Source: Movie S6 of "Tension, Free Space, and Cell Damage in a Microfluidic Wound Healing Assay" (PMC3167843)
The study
The authors culture a sheet of mouse mammary epithelial cells (CLS-1) in a fibronectin-coated microfluidic channel. Side-by-side laminar streams let them remove cells from one lane with trypsin, without scraping, while the rest of the sheet sees only medium. They compare what the remaining cells do with a classical scratch assay.

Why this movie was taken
It tests the part played by the cell-cell adhesion protein E-cadherin. An antibody against E-cadherin, meant to block its binding between cells, was added when the cells were seeded. Trypsin was then delivered to the left portion of the channel to clear it; the dark area at left in the first frame is this cleared space. Cells are stained with CMFDA, a dye that fills live cells (shown in grey). Single panel, fluorescence, 25x lens. The printed clock runs from 0 to 34 h over 137 frames, which implies about 15 min per frame. Scale bar 100 µm.

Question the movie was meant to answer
How do cells at the edge and further back behave over time next to the cleared space when E-cadherin is blocked?

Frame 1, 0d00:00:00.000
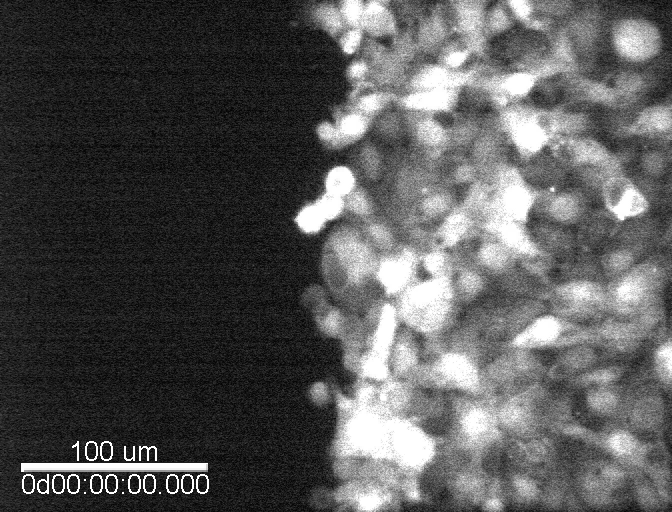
This is a sheet of mouse mammary epithelial cells whose mutual grip has been targeted. Normally, E-cadherin on one cell binds E-cadherin on its neighbour and couples through catenins to both cells' actin, so the sheet carries tension and moves as a unit. Integrins separately hold each cell to fibronectin. Beside open substrate, epithelial cells generally extend lamellipodia, and cadherin junctions pass the pull to the rows behind. With the antibody present since seeding, the movie asks whether free space alone still draws cells out, and whether they leave together or singly.

At time zero the trypsin lane is empty of labelled cells, and the remaining cells are still densely packed up to a ragged border. Blocking E-cadherin therefore has not prevented a crowded layer from forming; matrix adhesion, other junction proteins or incomplete block could explain that. Several border cells are compact and rounded, and one sits almost detached, probably from brief contact with trypsin or weak attachment. No broad lamellipodia are evident, though thin ones could be too dim to see. Farther back, spread, elongated and rounded cells mix. CMFDA retention indicates live cells, but its uneven brightness reflects dye loading and cell thickness, not E-cadherin level.

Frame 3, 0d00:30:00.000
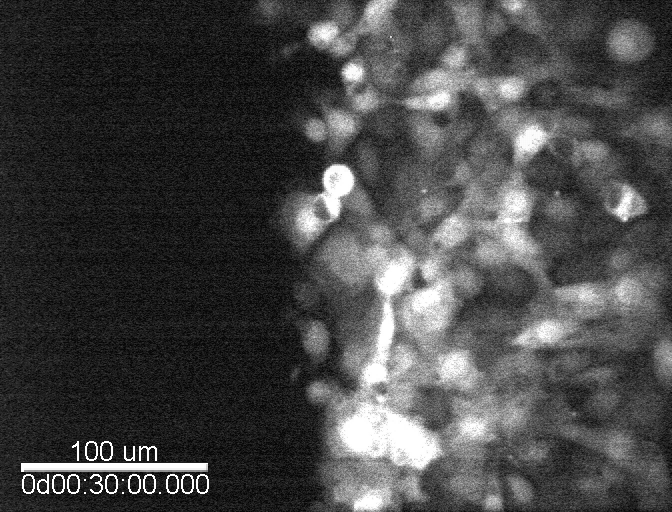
Border cells are attaching to the freed substrate and spreading within half an hour, so free space still triggers protrusion with the E-cadherin antibody present. The clearest case is the compact cell at the outermost point. By 15 min it has a dim skirt around its bright body, and by 30 min it has flattened into a broad fan facing the open lane. Its volume is being redistributed into a thin sheet, probably by Arp2/3-driven actin polymerization with new integrin contacts on fibronectin. Smaller skirts appear on border cells nearby, and the border creeps outward unevenly.

This fits the idea that some border rounding was reversible, whether from trypsin or from weak attachment. The spherical cell touching the fan stays round, so not every edge cell responds. Farther back, cells largely hold their positions, with no visible coordinated advance yet. Spreading by single cells needs little cadherin coupling, so this does not yet test whether the sheet moves together. The general dimming is probably bleaching or focus, not dye loss through death.

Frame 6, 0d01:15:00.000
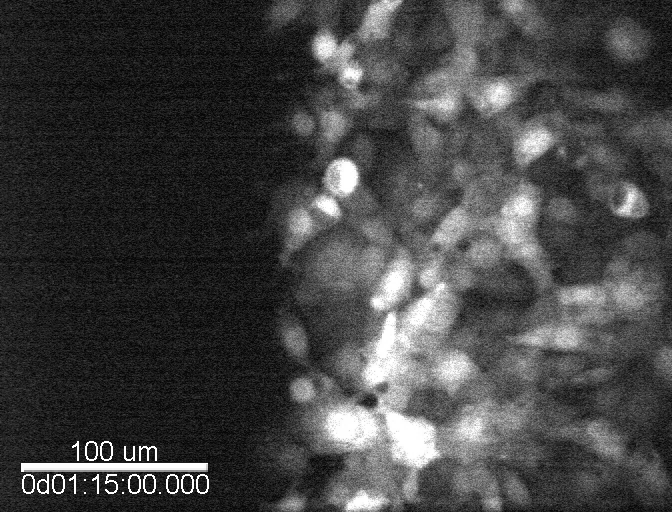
Border cells have gone from spreading in place to moving out, and some are separating from their neighbours. Several cell bodies along the lower border shift roughly 8 to 11 µm into the cleared lane in 45 minutes, and faint, thin cell regions now extend beyond them. Actin-driven protrusion and integrin traction on fibronectin probably power this.

The two brightest neighbours show the separation best: the border-side cell moves outward while its angular partner largely stays, so their broad contact narrows to a cleft. Dark gaps also enlarge just above them. Nearby, a spindle-shaped cell, or a process of one, loses its apparent link to the bright cell above, and its tip draws back, probably by actomyosin contraction.

Contacts giving way under pull fit weakened E-cadherin adhesion, but normal sheets also rearrange, so this is not proof. Cells farther back still mostly hold position, and the spherical border cell remains unspread.

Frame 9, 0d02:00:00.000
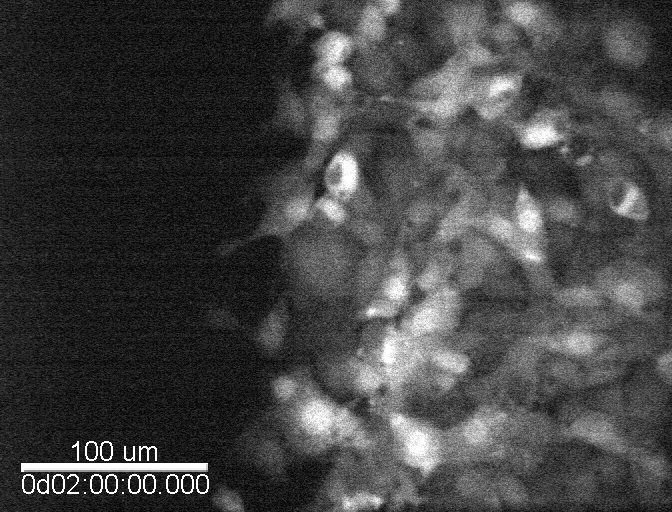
Border cells are now migrating into the cleared lane, each at its own pace. The fan-shaped outer cell has polarized, drawing out a thin process about 40 µm long that becomes clear only in the last 15 minutes, though faint traces ahead of it suggest a dim lamella had already explored there. An oval border cell lower down moves outward about 12 µm, with a dim patch, possibly its lamella, beyond it. The lowest border cell, if tracked correctly, goes roughly 30 µm. Such uneven advance probably reflects each cell's own Rac-driven protrusion and integrin traction.

The bright lower border cell again pulls outward while its angular partner stays. But contacts are not lost everywhere: the fan cell still seems joined to a stretched neighbour above it, so adhesion is probably weakened or only partly blocked.

Farther back, cells reshape and extend short processes without a consistent drift toward free space, so the border's motion is not yet visibly drawing the rows behind along. The spherical cell remains compact, now with a dark interior, perhaps a vacuole.

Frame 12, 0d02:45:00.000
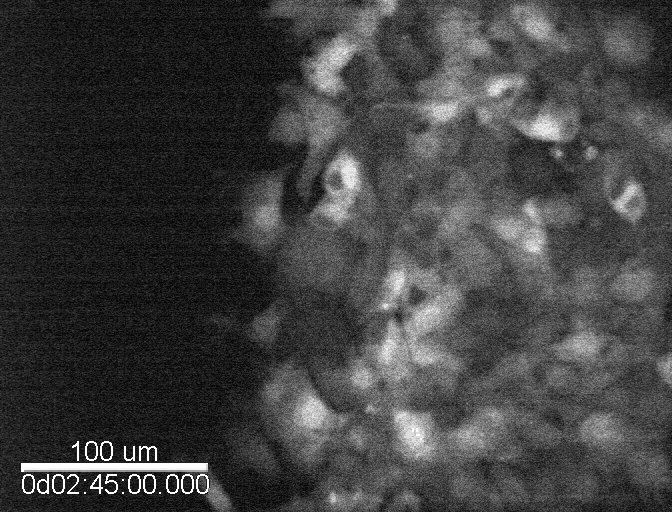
The outer fan cell has now broken from its neighbour and is moving into free space alone. It first withdraws most of its long process with little body movement. Between 2:15 and 2:30 its thin link to the stretched neighbour above gives way, and the body moves outward about 10 µm, then about 5 µm more. A dark gap is left, with the neighbour's tapered tail hanging beside it. Losing that tether probably let traction carry the cell forward; weakened E-cadherin would make the break easier, though the movie cannot show that directly. The earlier note's "polarized" now looks too strong, because that process was transient.

A second fine process, probably from the oval border cell, reaches roughly 55 µm at 2:15 and then shortens markedly while the body advances only slightly. Such extensions seem to probe the substrate without always gaining a firm hold.

Behind the border, a small gap opens between bright neighbours, and cells change shape without a shared outward drift.

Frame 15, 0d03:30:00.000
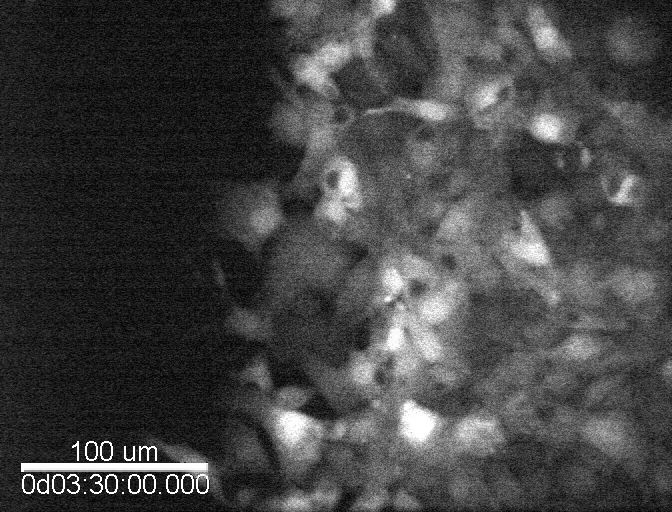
Border cells keep leaving the sheet separately, each with its own protrusion cycle, but separation can reverse. The freed fan cell slows: its body hardly moves while its thin lamella broadens outward by roughly 10 to 15 µm, probably rebuilding traction before another advance. The gap behind it stays fully dark until 3:00. The upper neighbour's blunt tip then widens across it, and by 3:30 a dim bridge again spans part of the gap, so the pair is probably coming back into contact. The oval border cell moves about 10 µm outward and its fine process changes direction. It first points straight into free space, but by 3:30 runs obliquely along the border toward the fan cell, consistent with repeated probing rather than fixed polarity. The lowest border cell sends a longer, tapering front into the lane.

At the lower border, the bright cell shifts about 12 µm and an open cleft widens behind it, mostly between 3:00 and 3:15. Two small cells beside it now look distinct, though sharper focus may have helped reveal them.

Farther back, one cell stretches a tail while another rounds up, with no shared outward drift. The gap noted between bright neighbours narrows, so not every loosened contact progresses to separation.

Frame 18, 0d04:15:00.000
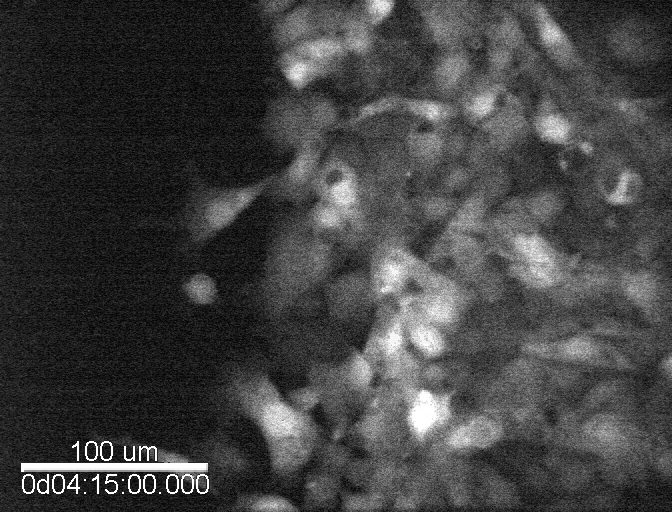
Border cells are now turning their probing into real displacement, and one has left the sheet entirely. Between 3:30 and 4:00 the oval border cell narrows, travels roughly 30 µm along the line of its oblique process, then stalls and rounds up in open space by 4:15. Probably the process gained a hold and actomyosin hauled the body along it, then adhesion was lost. Mitotic rounding is possible, but no division is visible. That process was therefore productive, not just probing as I suggested.

The fan cell barely moves until 3:45, then polarizes and shifts about 20 µm outward, trailing a tapered tail that stays joined to the neighbour above. The dark gap that parted these two cells for about half an hour has closed, so the contact was lost and then re-formed. Some adhesion, through residual cadherin or other molecules, evidently remains strong enough to hold a stretched tail for a while.

At the lower border, the bright cell elongates behind a broad front, though a small adjoining cell may contribute to it. Farther back, cells stretch or spread in differing directions, still without a shared outward drift.

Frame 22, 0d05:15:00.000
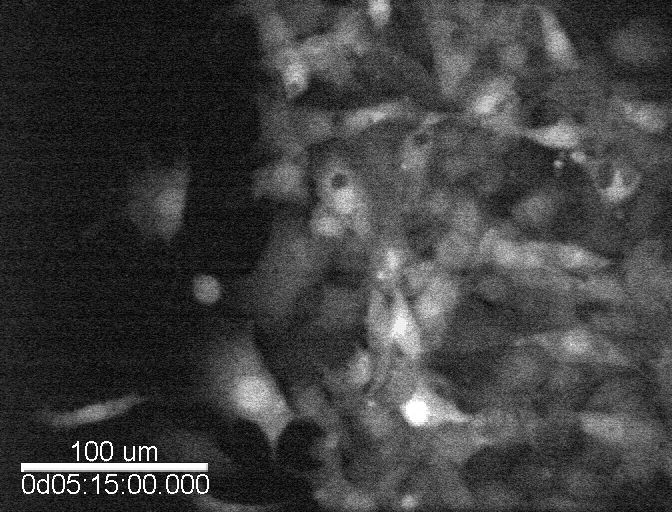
Single-cell escape is now established at the border: cells detach their rears and crawl off alone. The fan cell loses its tail between 4:15 and 4:30, jumping about 15 µm, then advances more slowly as a broad front with a blunt, almost straight rear. Tail release probably depends on actomyosin contraction and integrin detachment; the re-formed contact with its neighbour is visibly lost for a second time. Another cell, probably the lowest border cell, extends a long process, pulls up compactly by 4:45, and ends as an isolated spindle in the lane.

The bright lower border cell moves roughly 20 µm behind a widening lamella, but its tapered rear still seems tethered to the sheet, with gaps opening on either side. The oval cell stays round and nearly stationary without dividing, favouring poor adhesion over mitosis.

Farther back, the brightest cell sends a process away from free space, and another lengthens roughly perpendicular to the border. Stretching without net advance suggests local rearrangement, not coordinated following.

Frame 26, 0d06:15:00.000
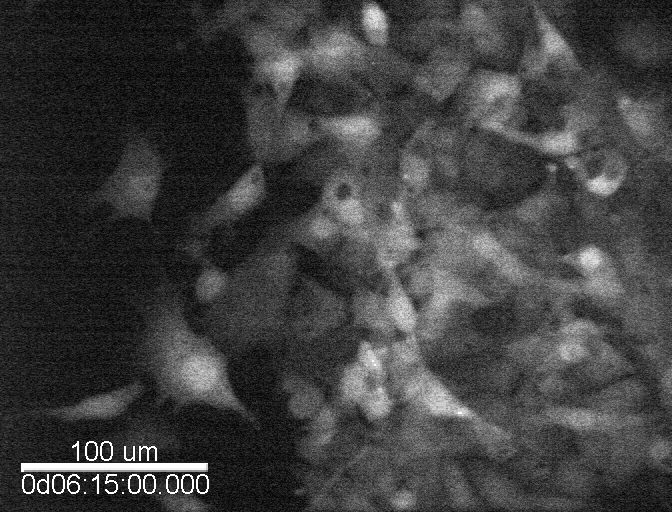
Border escape now involves larger cells, but it is no longer purely single-cell. The bright lower border cell frees its rear: its body travels roughly 30 µm, fastest between 5:30 and 5:45, and by 6:15 its tapered tail ends in a widening gap. Front traction with actomyosin-driven tail retraction probably overcame the remaining adhesion. The fan cell drifts a further 20 µm or so outward. Its former neighbour also leaves, stretching into a spindle mostly by 5:45 and then extending a faint front toward the rounded oval cell, while its rear tip still appears to touch the sheet.

Between these departing cells, a dim, flat border cell spreads outward about 15 µm to reach the almost stationary oval cell. It appears to keep contact with a flat neighbour that shifts the same way, hinting at local group movement through residual cadherin or other adhesions. Farther back, the brightest cell lengthens and others become compact, still without a common direction.

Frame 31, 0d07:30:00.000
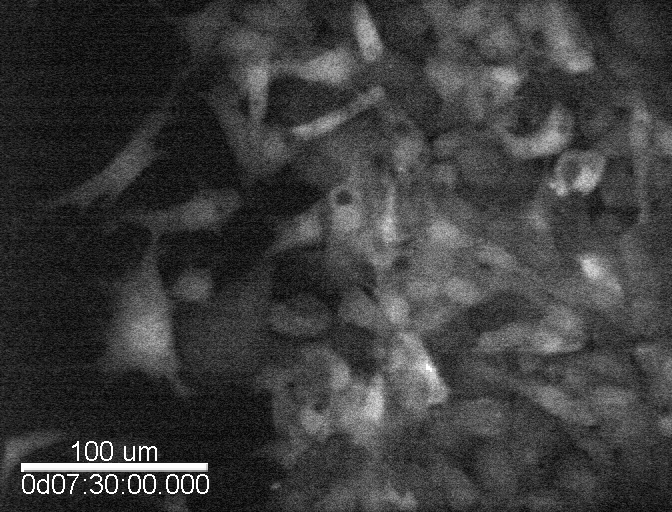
Escape has become looser and less straight: cells that left the sheet now turn, elongate and meet one another. The bright lower border cell moves roughly 35 µm, swinging its front along the border as its long tail shortens, and by 7:30 its thin process meets the front of the fan cell's former neighbour. That neighbour has freed its rear and advanced about 25 to 30 µm. Contact is visible, but adhesion is not shown. The fan cell stretches into an oblique spindle with little net body movement. The lowest spindle comes to the outer limit of the view by about 7:15, then by 7:30 bends to run along it, possibly because something there stops it.

The dim flat cell continues outward, but its link to the sheet narrows. The flat neighbour behind it becomes a compact oval as gaps open, weakening my suggestion of local group movement. Unequal traction across weak junctions would probably do this.

Farther back, one cell thins into a rod and the brightest cell withdraws its long process. Rows just behind the border creep outward by only about 5 µm, so reshaping still dominates there.

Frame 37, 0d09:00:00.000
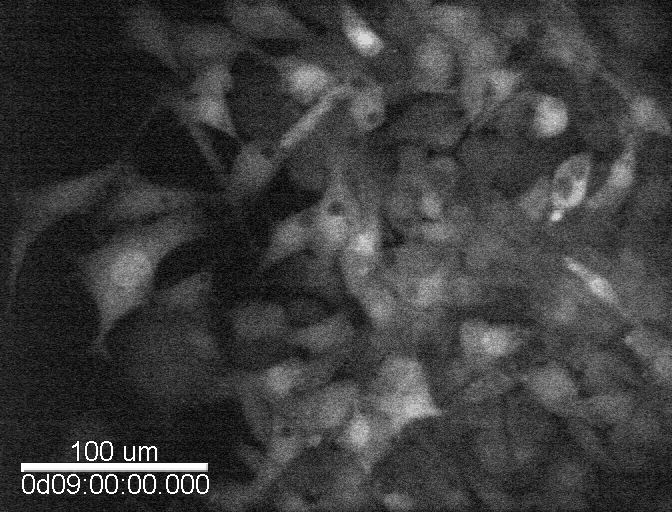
Escaped cells are repolarizing independently, and one now travels along the border rather than away from it. The fan cell sends a long process into free space by about 8:00. Its tip bends to run parallel to the border, as though it had met an edge. Its body then follows roughly 30 µm while the rear thins to a thread, probably traction followed by contraction. The bright lower border cell turns instead: its contacting process broadens along the fan cell's former neighbour, and its body moves about 30 µm, mostly parallel to the border with only about 10 µm of outward progress, leaving a tapered tail behind. This favours direction set by local protrusion and contact rather than free space alone. The three cells now lie close together, but that does not show junctions.

The oval cell flattens into a wedge, supporting reversible adhesion loss, while the dim flat cell moves farther out as a broad disc.

Farther back, one bright cell rounds up, perhaps for mitosis, though no division is visible. Several cells behind the border shift 10 to 20 µm outward, and tracked tissue 40 to 80 µm behind it moves about 10 µm, against only about 3 µm deeper in. Following has thus begun, and it fades with distance from the border.

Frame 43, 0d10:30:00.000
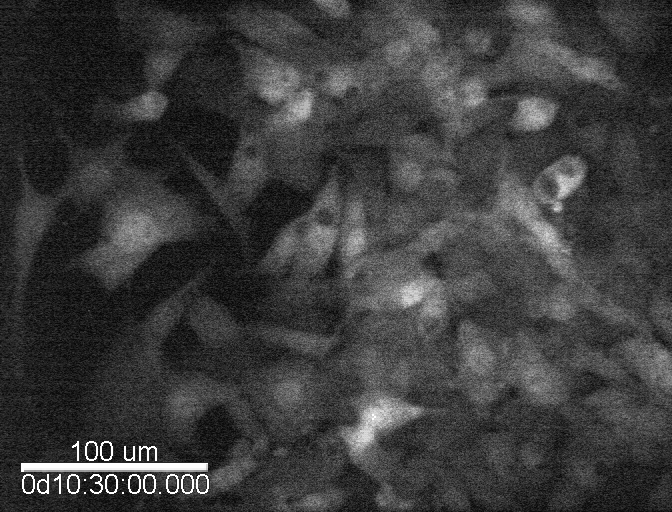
Outward following is now clearer, but it runs as loose, uneven streams. Behind the flat disc-like cell, three or four cells move about 25 to 50 µm toward free space, if tracked correctly. One draws a thin, stretched follower behind it, so residual adhesion may pass on some pull. The bright pair farther back mostly contracts and overlaps, with little advance.

At the front, directions still diverge. The fan cell lets its inner end go by about 9:30 and lies straight along the outer limit of the lane, where its bent process had pointed. It stays on that line instead of continuing outward, so it has probably met the channel's side wall, and contact there, rather than free polarity, would set its direction. Its former neighbour moves about 30 µm outward and rounds, while the bright lower border cell retracts its tail and shifts about 20 µm along the border.

Deep in the layer, a spindle cell appears to curl around the vacuolated cell and reach its border-facing side, though it blends with a dim neighbour. Such sliding needs contacts that remodel readily, consistent with weak cadherin adhesion. The vacuoles become more conspicuous, perhaps reflecting stress. The rounded bright cell becomes oval without dividing, making mitosis less likely.

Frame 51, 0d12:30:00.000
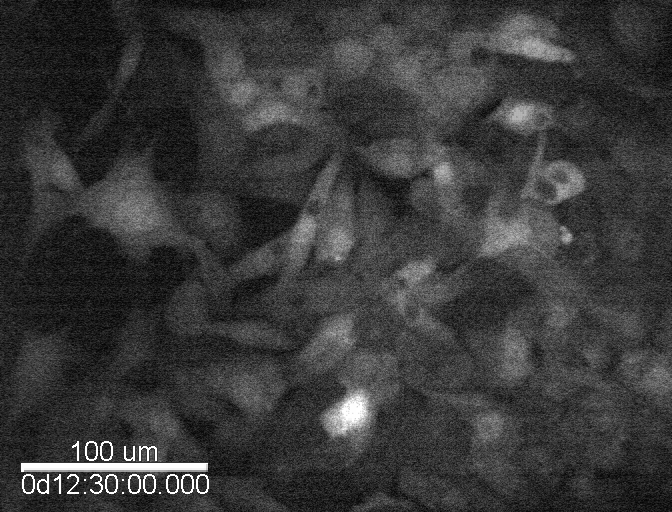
Migration toward free space now reaches well behind the border, where cells slide individually between neighbours. A bright cell deep in the layer thins into a spindle roughly 55 µm long by 11:15. It then frees its inner end and shortens into an oval by 12:15, having moved about 50 µm obliquely outward while the tissue around it moves only about 5 to 10 µm. This stretch-and-release cycle resembles the earlier border escapes. Weak cadherin contacts probably ease it, though no untreated sheet is seen here.

Near the front, a compact cell becomes a spindle and travels about 60 µm to meet the broad cell ahead of the sheet. That cell hardly advances but becomes star-shaped, sending a process back toward the followers, so contacts re-form into a loose network. The fan cell meanwhile glides along the outer limit as a thin spindle, then spreads and dims by 11:45.

The two overlapping bright cells withdraw their arms and draw together into one compact mass by 12:15, so this is not simply one cell rounding; detachment, or mitosis in one of them, could contribute. The previously rounded deep cell tapers again, further weakening the mitosis reading for it. The vacuolated cell stays put, but a bright fragment separates from it, consistent with damage.

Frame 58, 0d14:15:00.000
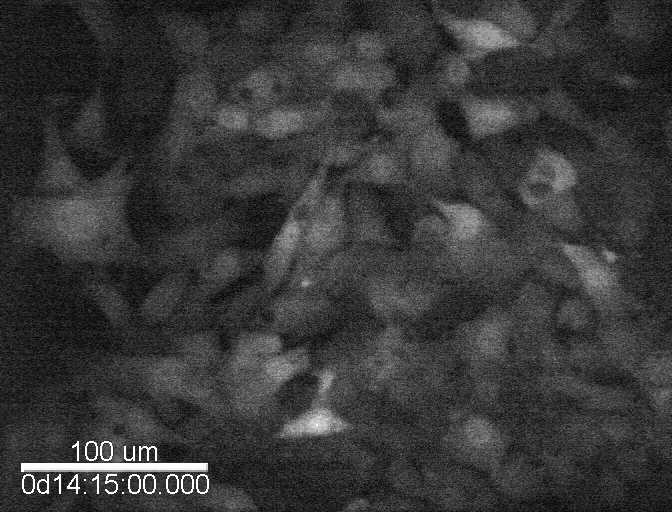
Cells keep gaining and losing contacts within minutes, so links rarely hold long enough to pass on pull. The star-shaped cell at the front loses its rearward process by 12:45, then moves about 30 to 35 µm outward as a broad cell, overlapping the cell ahead. The loose network I described was therefore short-lived, although an oval follower still advances about 15 µm on its own.

The compact bright mass resolves into two bodies between 13:15 and 13:30, and its bright area roughly halves. The upper body flattens into its neighbours; the lower stays brightest. By 14:00 a thin bridge joins them, and by 14:15 it has parted, leaving a knobbed stalk on the lower cell. Because two bright cells had overlapped here, their separation is the simplest reading, with actomyosin tension pulling out a weak junction. Division of one rounded cell, ending with a cytoplasmic bridge, would look similar and is not excluded.

Deep in the layer, directions diverge. Two bright cells shift roughly 20 µm toward free space, while one below the vacuolated cell travels about 50 µm away from it, with the bright fragment apparently carried along. Following is thus only a loose bias, strongest near the front and fading inward, probably because crowded cells steer by local contacts and gaps.

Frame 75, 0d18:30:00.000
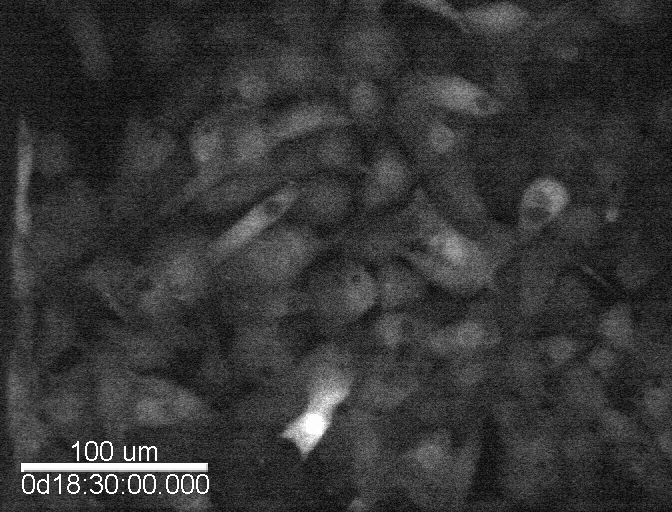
More front cells have now run out of free space: they reach the outer boundary the fan cell met earlier, probably the channel's side wall, and realign along it. The broad star-shaped cell already has a straight outer edge by 15:00 and is a narrow strip by 15:30. By 18:30 a line of probably several cells extends about 180 µm along this boundary. Since traction can no longer carry them outward, actin and adhesions probably orient along the wall, and some cells may climb it, which would make them look thin and bright.

Behind them, dim followers spread until most of the cleared lane is occupied, with one gap left near its upper end. Blocking E-cadherin has therefore not stopped cells from refilling most of the lane. Loose crawling and spreading achieve this, though neighbours lying side by side do not show that junctions re-formed.

The brightest cell withdraws its stalk and is compact and round by 17:15, tethered by a fine trailing thread. From about 17:45 it respreads with a broad front and forked rear, without dividing. Dark, vacuole-like cavities now show in several cells, possibly from stress.

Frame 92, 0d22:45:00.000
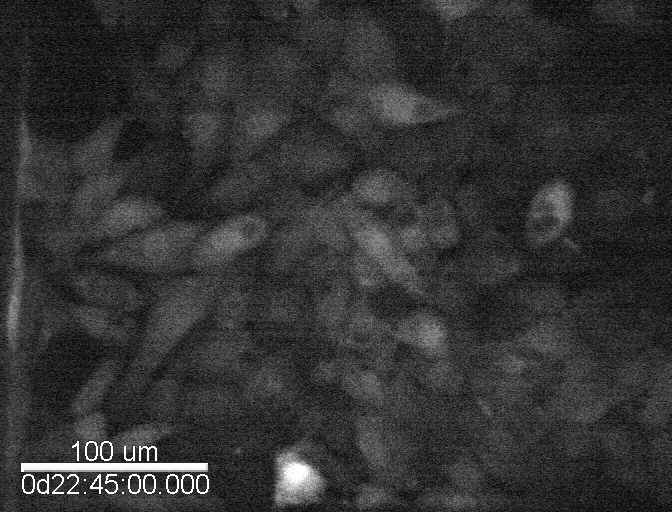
Reaching the side wall has not settled the layer: cells keep crawling and trading places within the mostly filled lane. A broad, flat cell behind the wall narrows into an oblique spindle, mostly after 21:15, while the cavity-bearing spindle shortens and shifts about 15 to 20 µm toward the wall, nearly end to end with the cell ahead. Dark spaces still separate neighbours there. The upper gap also persists although an elongated cell passes through it. Rows well behind the old border creep outward by roughly 10 to 15 µm in these four hours, so a slow, shared bias toward the wall underlies the individual movements.

Farther back, a hole opens between bright cells by 20:00 and later narrows, suggesting contacts yield to pull before cells crawl back. The brightest cell thins at its middle and draws in its far lobe between 20:30 and 21:15. It becomes star-shaped, then moves about 18 µm along the lane after 22:00, probably by retraction and repolarization.

Wall-aligned cells stay thin as their brightest stretch shifts along the boundary, perhaps by sliding. The vacuolated cell stays nearly still while its fragment drifts away, consistent with damage.

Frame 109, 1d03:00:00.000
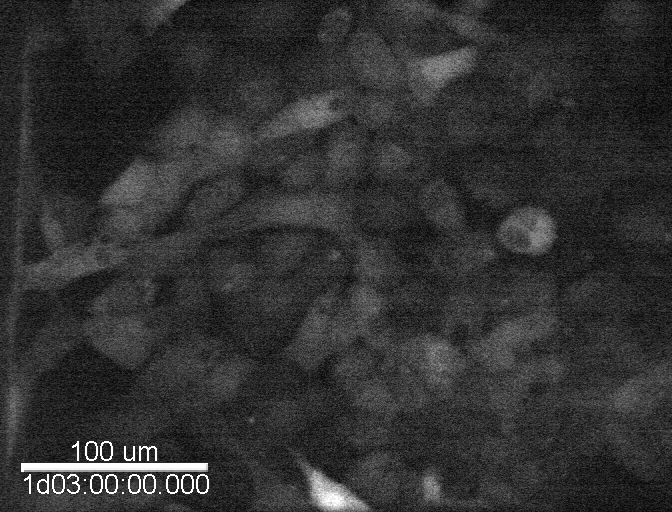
Migration toward the wall now runs as head-to-tail streams, but cells leave ground uncovered as they go. The cavity-bearing spindle crawls roughly 70 µm and its front reaches the wall by about 1d02:15. Behind it, dim cells line up, and the bright oblique cell shortens, then by 1d03:00 appears stretched along the same curved path. Cells may be following tracks opened by their neighbours, or residual adhesion may transmit pull; alignment alone cannot separate these.

The upper gap widens as nearby cells shift and pack into an oblique band. With E-cadherin targeted, weak contacts probably let traction pull the layer apart faster than spreading refills it, so coverage is reversible.

Another bright cell, if tracked correctly, rounds near 1d01:00, then elongates, having moved about 45 µm toward the wall; its cavity does not prevent crawling. The vacuolated cell shifts about 15 µm and rounds into a sphere, fitting stress or detachment. The brightest cell repolarizes into a spindle.

